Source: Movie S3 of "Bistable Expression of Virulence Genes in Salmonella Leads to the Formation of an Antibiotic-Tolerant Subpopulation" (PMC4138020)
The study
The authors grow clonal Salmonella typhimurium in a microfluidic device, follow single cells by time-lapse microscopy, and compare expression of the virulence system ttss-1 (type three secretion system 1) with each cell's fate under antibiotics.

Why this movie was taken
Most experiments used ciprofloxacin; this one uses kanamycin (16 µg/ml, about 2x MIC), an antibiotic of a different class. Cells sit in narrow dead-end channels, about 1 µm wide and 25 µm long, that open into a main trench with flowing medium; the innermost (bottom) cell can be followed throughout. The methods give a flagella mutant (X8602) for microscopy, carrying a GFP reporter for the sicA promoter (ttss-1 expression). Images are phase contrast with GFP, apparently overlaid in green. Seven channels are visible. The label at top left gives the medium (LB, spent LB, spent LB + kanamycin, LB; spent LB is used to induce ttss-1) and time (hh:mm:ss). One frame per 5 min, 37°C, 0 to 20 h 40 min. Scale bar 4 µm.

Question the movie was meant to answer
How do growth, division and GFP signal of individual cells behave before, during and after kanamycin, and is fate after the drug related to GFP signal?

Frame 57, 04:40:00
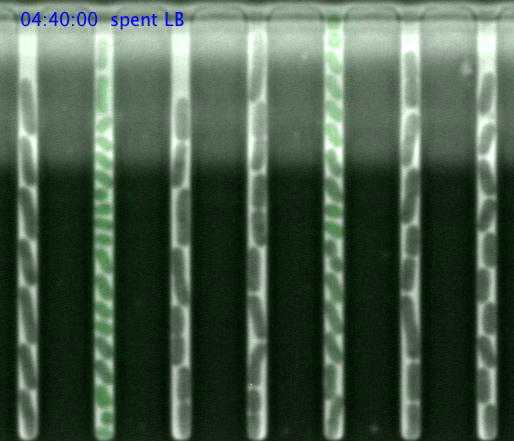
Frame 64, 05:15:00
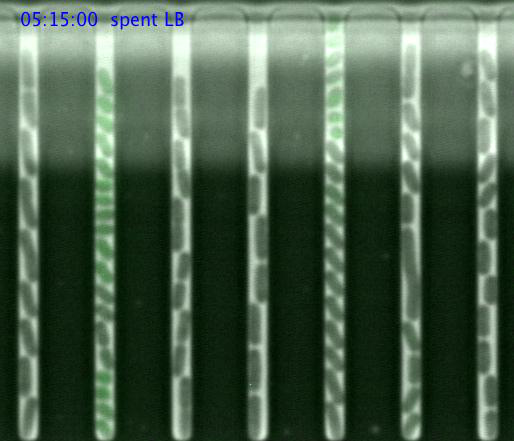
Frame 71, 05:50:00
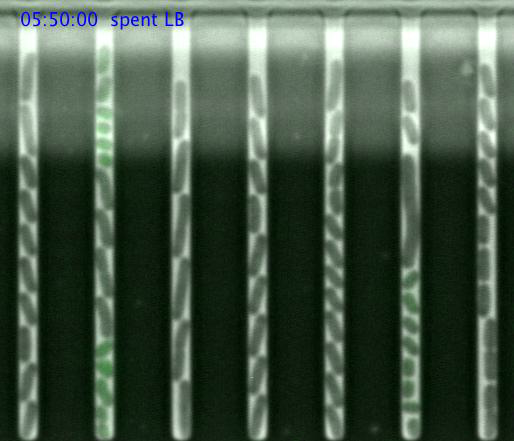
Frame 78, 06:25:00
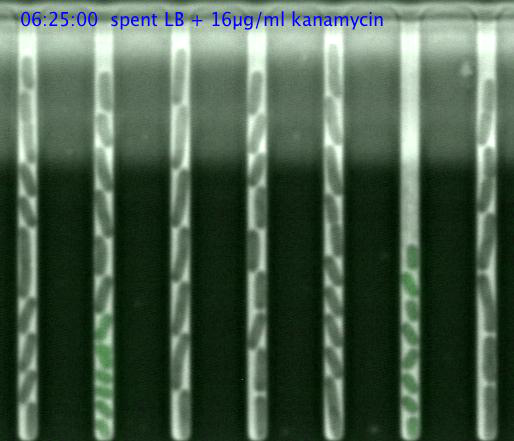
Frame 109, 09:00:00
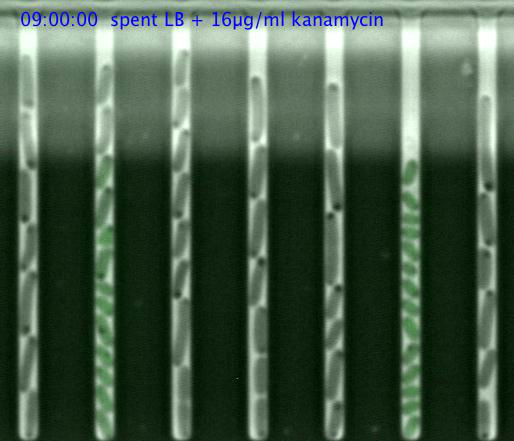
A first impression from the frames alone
Ttss-1 expressers keep growing and dividing for about 3 h in about 2x MIC kanamycin, so survival does not look like dormancy. Seen: from 06:25 to 09:00 the expressing stretch in the mixed channel extends about 2.2-fold and displaces arrested relatives. The sixth channel goes from about 8 to about 14 GFP-positive cells. GFP-negative cells stop by about 07:40. GFP stays clear or rises, so translation continues. Established: classic persisters are usually thought of as non-growing, and a level above MIC should stop growth of the bulk population. Inference: the drug may be limited inside these cells, for example by lower proton motive force and uptake or by a lower ribosome or mistranslation load. That would be a growing, phenotypically resistant-like state rather than a pause.

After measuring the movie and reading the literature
Virulent cells stop dividing before growth in kanamycin
In the two channels of Salmonella making their invasion machinery, cells divided for under two hours of a three-hour kanamycin pulse and then stopped dividing, while still enlarging clearly in one channel and weakly in the other, as neighbours without the machinery stood still.

The first reader saw invasion-system expressers (T1+) growing and dividing through a three-hour kanamycin pulse and proposed a growing, resistant-like state. Sustained division fails, and sustained growth is clear in only one of the two T1+ channels.

Kanamycin is labelled from 06:00 to 09:00. Non-expressers stop growing by about 07:25 in four of five channels; the fifth is noisier and later. T1+ cells go from 14 to 25, 8 to 14 in channel 6 and 6 to 11 in channel 2, but every division I can find is over by about 07:50. In the last 70 min of drug I found none among those 25 cells, in two families, where about six would be expected at the authors' drug-free rate.

Channel 2 goes on elongating after that. Five landmarks rise by roughly 30% or more within an hour, while fifteen in three non-expressing channels move under 1 um. The rate, 0.33-0.76 doublings/h, overlaps the best-tracked drug-free T1+ rates in this movie, 0.35-0.68. Channel 6 is weaker: while its count went from 8 to 14 its phase darkness rose just 3%, so it mostly made smaller cells; later its area rose 16-28% and darkness 13%. Its front also misleads, standing still for over an hour while cells packed sideways, then jumping at the medium switch. Swelling is not excluded.

After washout T1+ cells speed up, but divisions are visible only from about 10-11.5 h and some T1+ cells never recover. The best reading is slow, partial inhibition of an active slow-growing state. Drug uptake, membrane potential and ribosome load are untested, and there is no equal-length drug-free control, so the cause is inferred from timing.

No second kanamycin movie exists. Ciprofloxacin Movie S1 looks similar by eye; Movie S4 could not be measured.

The paper already argues for slow growth, not dormancy, and its Figure S4 plots divisions in this experiment ending early in the pulse. Its elongation analysis stops 25 min into drug. Growing persisters are known in E. coli. For kanamycin, slow growth on poor nutrients makes E. coli more sensitive, so protection by slow growth is not automatic. What remains new is small: enlargement outlasting division, clear in one channel and weak in another.

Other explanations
1. Sustained growing, resistant-like state (first reader). For: channel 2 late rate (0.33-0.76/h) overlaps the drug-free T1+ reference (0.35-0.68/h). Against: 0 divisions in 25 cells over the last 70 min, channel 6 mostly slower, late recovery and deaths, Fig S4. About 0.12.
2. Reorientation and loosening only. For: channel 6's front jump is this, and its early size gain is near nil by phase darkness. Against: counts rise; channel 2 area and landmarks both rise. About 0.08 as a full explanation; a large contributor in channel 6.
3. Late swelling instead of biomass growth. For: no division, phase darkness rises less than area in channel 6 (1.13 against 1.16-1.28), GFP per pixel falls in channel 2. Against: recovery afterwards. Landmarks do not separate swelling from growth. About 0.2 for a substantial share of late enlargement; overlaps the main reading.
4. Late drug arrival. Against: bottom T1- cells in neighbouring channels stop. Under 0.03.
5. New GFP switch-on inflating counts. For: channel 6 switched on around frame 66; channel 2 has dim cells. Against: channel 6 sits below an empty stretch from frame 76, so its 8 to 14 is division. About 0.05.

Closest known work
Nearest: PMC4138020 (opened), same movie; plots division times in kanamycin but not later in-drug growth.
PMC12074638 (opened at passages): E. coli growing persisters under ampicillin; some keep growing throughout, one stops after its first in-drug division and resumes about 6 h after washout. Same kind; different organism and drug, no pre-marked virulence subpopulation.
PMC4380930 (opened at passages): for kanamycin, E. coli growing faster on richer nutrients is LESS susceptible, opposite to a simple 'slow growth protects' rule, but it is a steady-state IC50 by nutrient, not survival after a pulse.
PMC3145796 (opened at passages): slower active growth of TTSS-1+ cells without drug.
Not opened, openings seen only: PMC8546535, PMC8847742, PMC9173744.
Left as new: only that division stopped while enlargement went on, seen in two channels (clear in one).

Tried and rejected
Watershed counting: merged cells with walls, called T1- cells positive; dropped. Front position: confounded by packing and the bright band. Landmark tracking: good in channel 2 late and in T1- channels; poor in channel 6 over 12 frames (match 0.40-0.87), in channel 2 early in the drug and in Movie S4 T1+ channels; those values are not used. Drug-free windows after frame 50 and the channel 5 window 44-50 gave erratic rates and are not used as the reference. Brightness dips handled by background subtraction. Late channel 6 area tested at five thresholds. Earlier statement that T1+ area rates near 0.3-0.4/h hold in both channels is withdrawn: they hold in channel 2; channel 6 is weaker.

